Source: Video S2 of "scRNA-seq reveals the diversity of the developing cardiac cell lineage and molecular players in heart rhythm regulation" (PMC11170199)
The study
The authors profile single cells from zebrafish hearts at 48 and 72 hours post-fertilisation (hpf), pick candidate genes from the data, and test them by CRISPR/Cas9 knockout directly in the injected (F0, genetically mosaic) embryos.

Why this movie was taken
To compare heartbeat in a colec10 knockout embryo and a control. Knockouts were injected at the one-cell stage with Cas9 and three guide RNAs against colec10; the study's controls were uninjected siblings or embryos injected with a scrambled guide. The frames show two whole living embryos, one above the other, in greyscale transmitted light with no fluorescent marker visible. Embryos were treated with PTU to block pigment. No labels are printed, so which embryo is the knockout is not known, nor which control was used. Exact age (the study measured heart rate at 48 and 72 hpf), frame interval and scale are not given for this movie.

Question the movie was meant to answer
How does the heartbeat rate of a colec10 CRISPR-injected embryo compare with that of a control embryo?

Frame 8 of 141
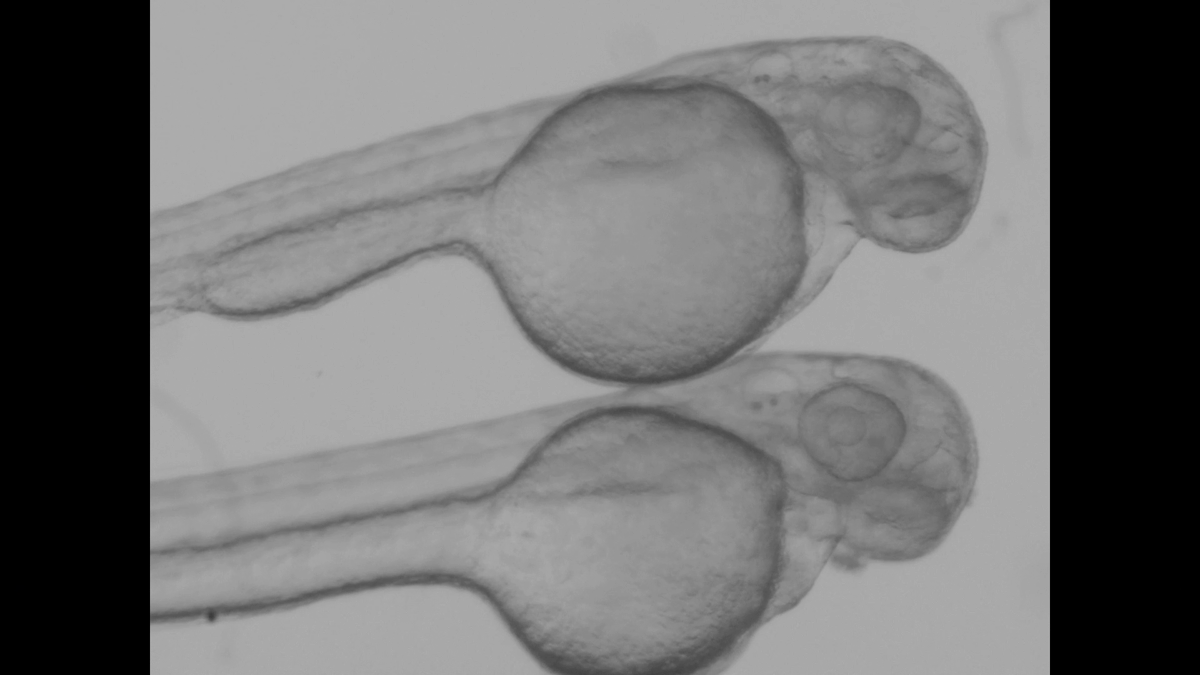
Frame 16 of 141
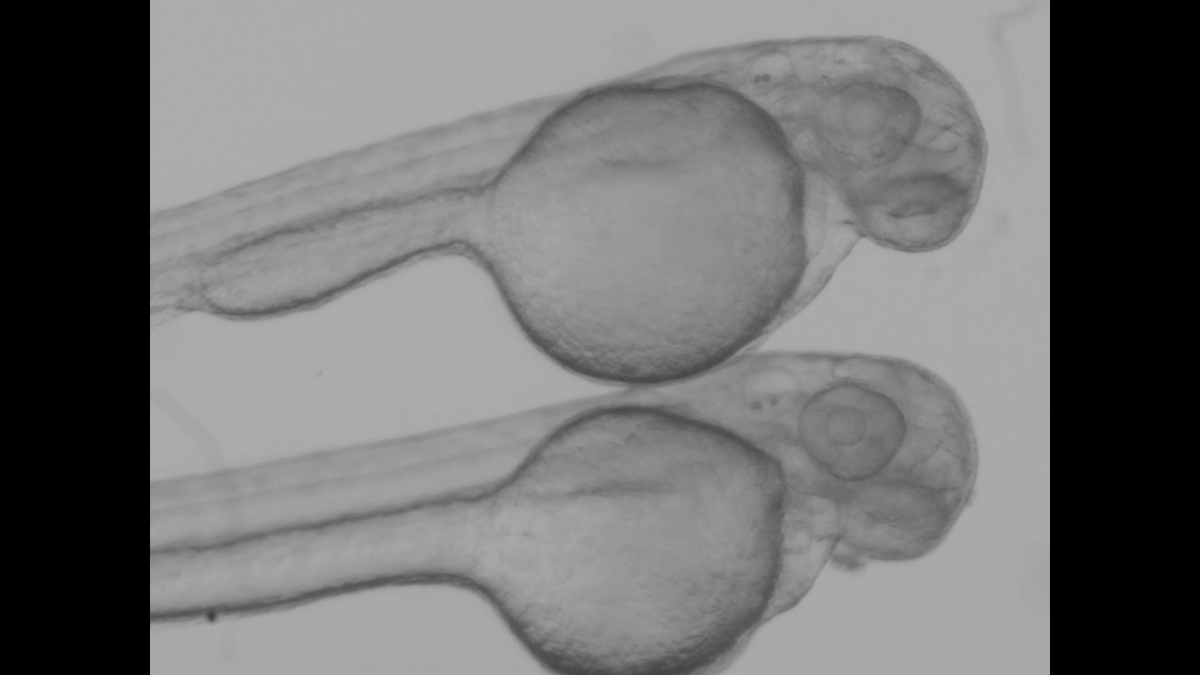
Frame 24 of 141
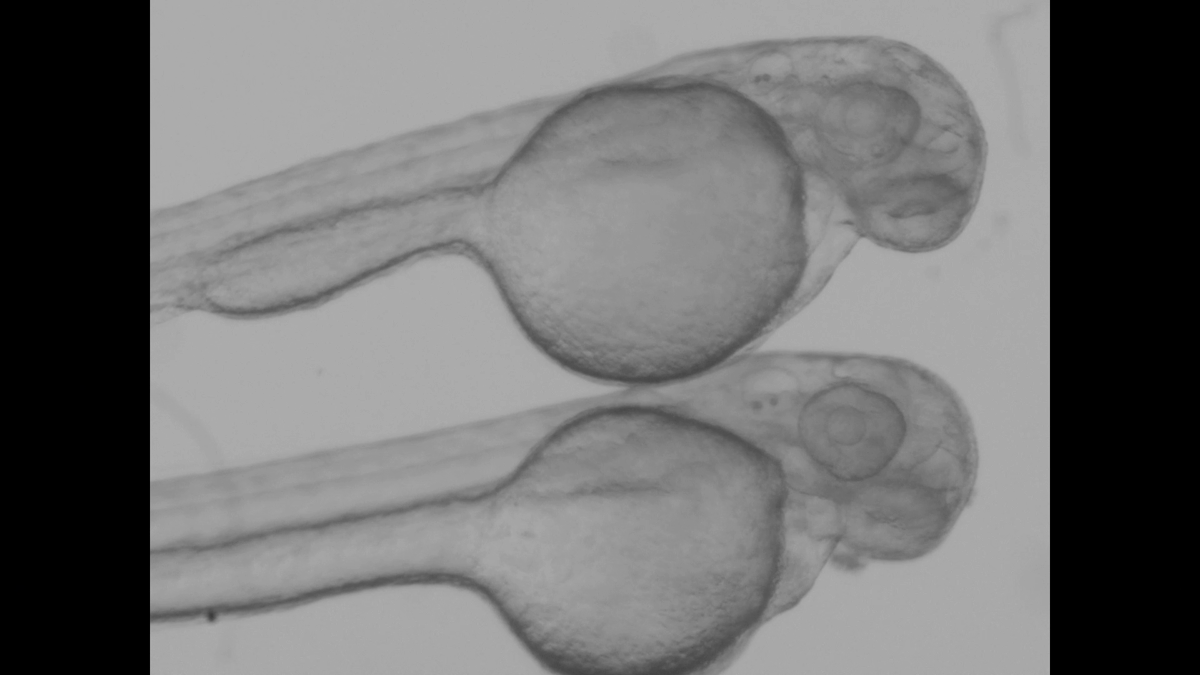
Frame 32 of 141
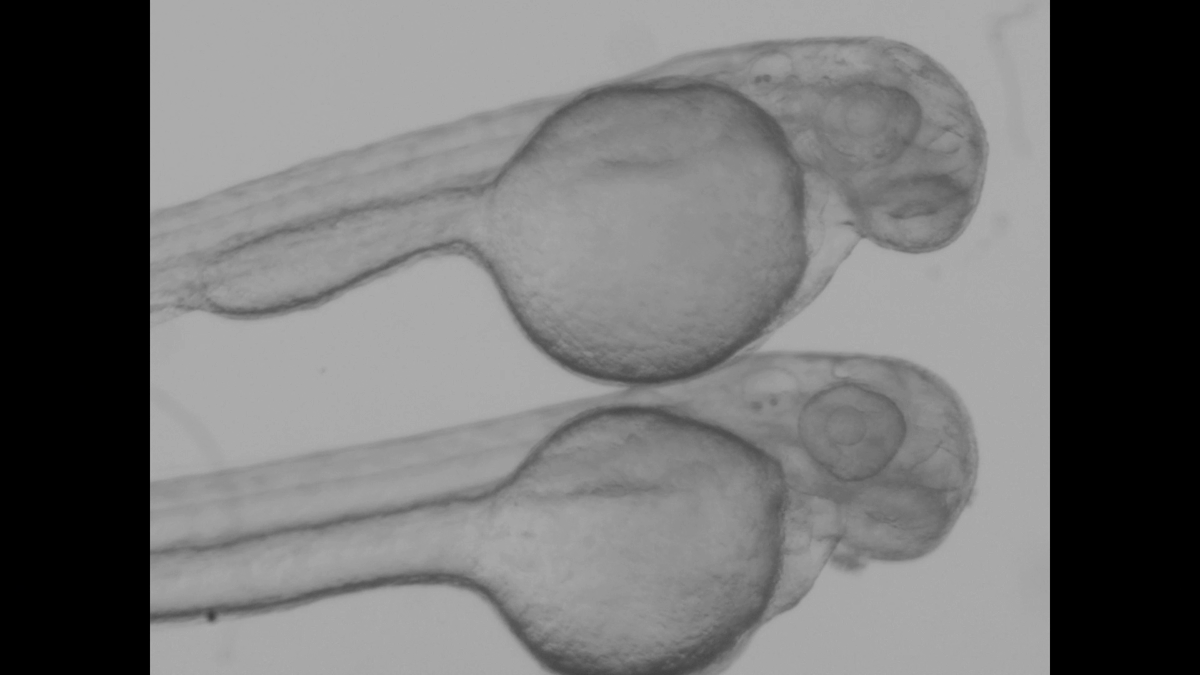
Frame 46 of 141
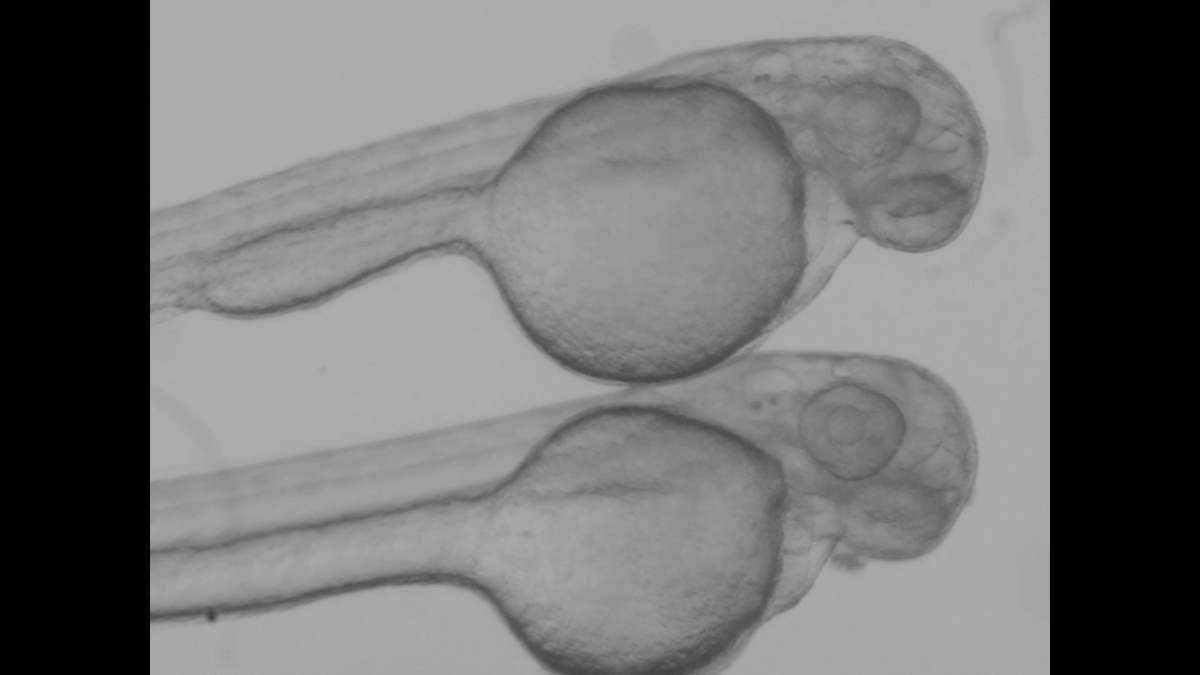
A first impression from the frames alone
The slow heart is slow because it rests longer, with a contraction sequence of similar length. Seen: from atrial onset to the end of ventricular shortening takes roughly 11 to 14 frames in both hearts, but the upper heart then stays almost still for more than ten frames (about 36 to 47, 62 to 74, 89 to 100 and 115 to 127). Every atrial contraction is followed by a ventricular one. Inference: the change lies in impulse generation or its exit from the inflow, rather than in atrioventricular conduction or contraction speed. General cooling or delay would be expected to stretch the contraction as well, so this points to a fairly selective effect on pacing.

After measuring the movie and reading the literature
Slow fish heart gains filling time between beats
In one slow and one faster zebrafish embryo heart filmed side by side, contraction takes nearly the same time, and most of the slow heart's extra time per beat is spent slowly refilling between beats, as is usual in slow hearts and not proof of a pacemaker fault.

The tests that would show a pacemaker cause could not be run: there is no atrial pacing, inflow calcium or voltage imaging, rate-matched control or genotype label. What follows is timing in one pair of embryos.

The upper heart beats every 26.25 frames and the lower every 15.35. In 4 of 4 fully measured upper beats and 8 of 8 lower beats, the atrium contracts and the ventricle follows. From atrial onset to nearly complete ventricular shortening takes 11.3 ± 0.2 and 10.7 ± 0.8 frames. The remaining interval is 14.9 frames (3 of 3 between 14.2 and 15.3) and 4.7 frames (7 of 7 between 2.9 and 5.5). Shifting the measuring boxes 60 times gives a sequence ratio of 1.09 (1.04 to 1.13) against a cycle ratio of 1.71; rest takes 89-96% of the added time, and both halves of the movie agree.

Some measurements went the other way. Each chamber's contraction is about 25% longer in the slow heart. The pause is not still: the ventricle refills by about half its range before the atrium fires. A cruder whole-heart motion measure suggested nearly proportional stretching at one threshold, but it was unstable. The other movie, for atp1b3b, repeats the pattern more weakly: cycle 1.67-fold, sequence 1.19-fold, rest about 77% of the difference, with embryos in different orientations.

The timing contradicts primary atrioventricular block and proportional slowing in this pair. It fits fewer beats being started or reaching the atrium. It does not make the effect selective, because diastole generally absorbs most of a change in rate, and caffeine-slowed zebrafish hearts lengthen relaxation too. Cooling is unlikely mainly because the embryos share a field and presumably a bath.

An important rival is poor circulation or delay. Moving texture over the yolk is found in 0 of 45 tiles in the upper embryo and 22 of 45 in the lower; some flow at the upper rim is not excluded. Yet the slow atp1b3b-movie embryo has moving texture in one yolk patch, so lost flow is not needed for slowing. Stage was not measured, and exit block remains possible.

The source paper plots rate only (Figure 4; Supplementary Figure 6), proposes a rhythm role and could not detect colec10 by in situ methods. The nearest paper, on schneckentempo, shows regular 1:1 bradycardia and proves slow initiation by pacing. What remains new is a division of the cycle in one unlabelled pair: real, but expected.

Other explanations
1. Cooling or anaesthetic: both embryos share one field and presumably one bath; under 5% as a cause of the difference. The claim that cooling stretches contraction is untested here; PMC2291041 reports faster ventricular systolic wall motion at 28 than 22 °C.
2. Poor circulation, delay or injection effect: open, about 40%. Moving-texture test over the yolk: upper 0 of 45 tiles above 1.5 times background, lower 22 of 45. An earlier value of 0.72 at the upper front rim pointed the other way; with beat-locked motion removed its median is 0.38 against background 0.39, though the 95th percentile is 1.0, so some flow at the rim is not excluded. Both S1 embryos, including the slow one, show moving texture in one yolk patch (1.59 and 1.86, background 0.59; another left patch 0.56), so lost flow is not required for a slow heart. Head posture and ear size looked younger, but stage was not measured.
3. Exit block at the inflow: steady intervals (3 of 3) argue against intermittent block; constant 2:1 block is invisible here. About 10%.
4. Secondary to failed looping: the upper chambers look in line (impression); the paper reports failed looping in 160 of 347 colec10 embryos. Open.
5. Primary atrioventricular block or proportional slowing of all phases: contradicted in this pair.
6. Vagal or metabolic slowing: not testable. Percentages overlap, as 2 and 4 may act through slow initiation.

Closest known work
Nearest: PMC4335124 (opened), zebrafish schneckentempo (DLST): regular bradycardia from 48 hpf, each atrial contraction followed by a ventricular one, normal fractional shortening, calcium imaging, and atrial pacing that restores rate in 15 hearts. Same: slow, regular, coupled beats. Differs: proves slow initiation; passages read do not divide the cycle. Left as new: only the measured division of the cycle in one unlabelled colec10-movie pair.
PMC8771564 (opened): caffeine bradycardia in zebrafish larvae prolongs the shared relaxation phase. Same: extra time in relaxation. Differs: drug, calcium, 3 dpf.
PMC2365937 (opened): human stress, diastole changes more than systole with rate. Same general rule; different species.
PMC2291041 (opened): temperature and zebrafish ventricular wall velocity; bears on cooling.
PMC9281569 (opened for selected words): zebrafish HCN4; no phase durations found in those passages.
PMC11170199 (opened): source.

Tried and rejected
Lower ventricular wall tracking failed in beats 6-8 and was replaced by chamber-box components. Whole-heart motion-energy duty cycles depended on threshold; at 0.3 they favoured proportional stretching in both movies, and they are reported but not relied on. The first timing script failed. Beats per minute were not calculated: the frame interval is unknown, and 34 fps is given only for fluorescent 72 hpf recordings.

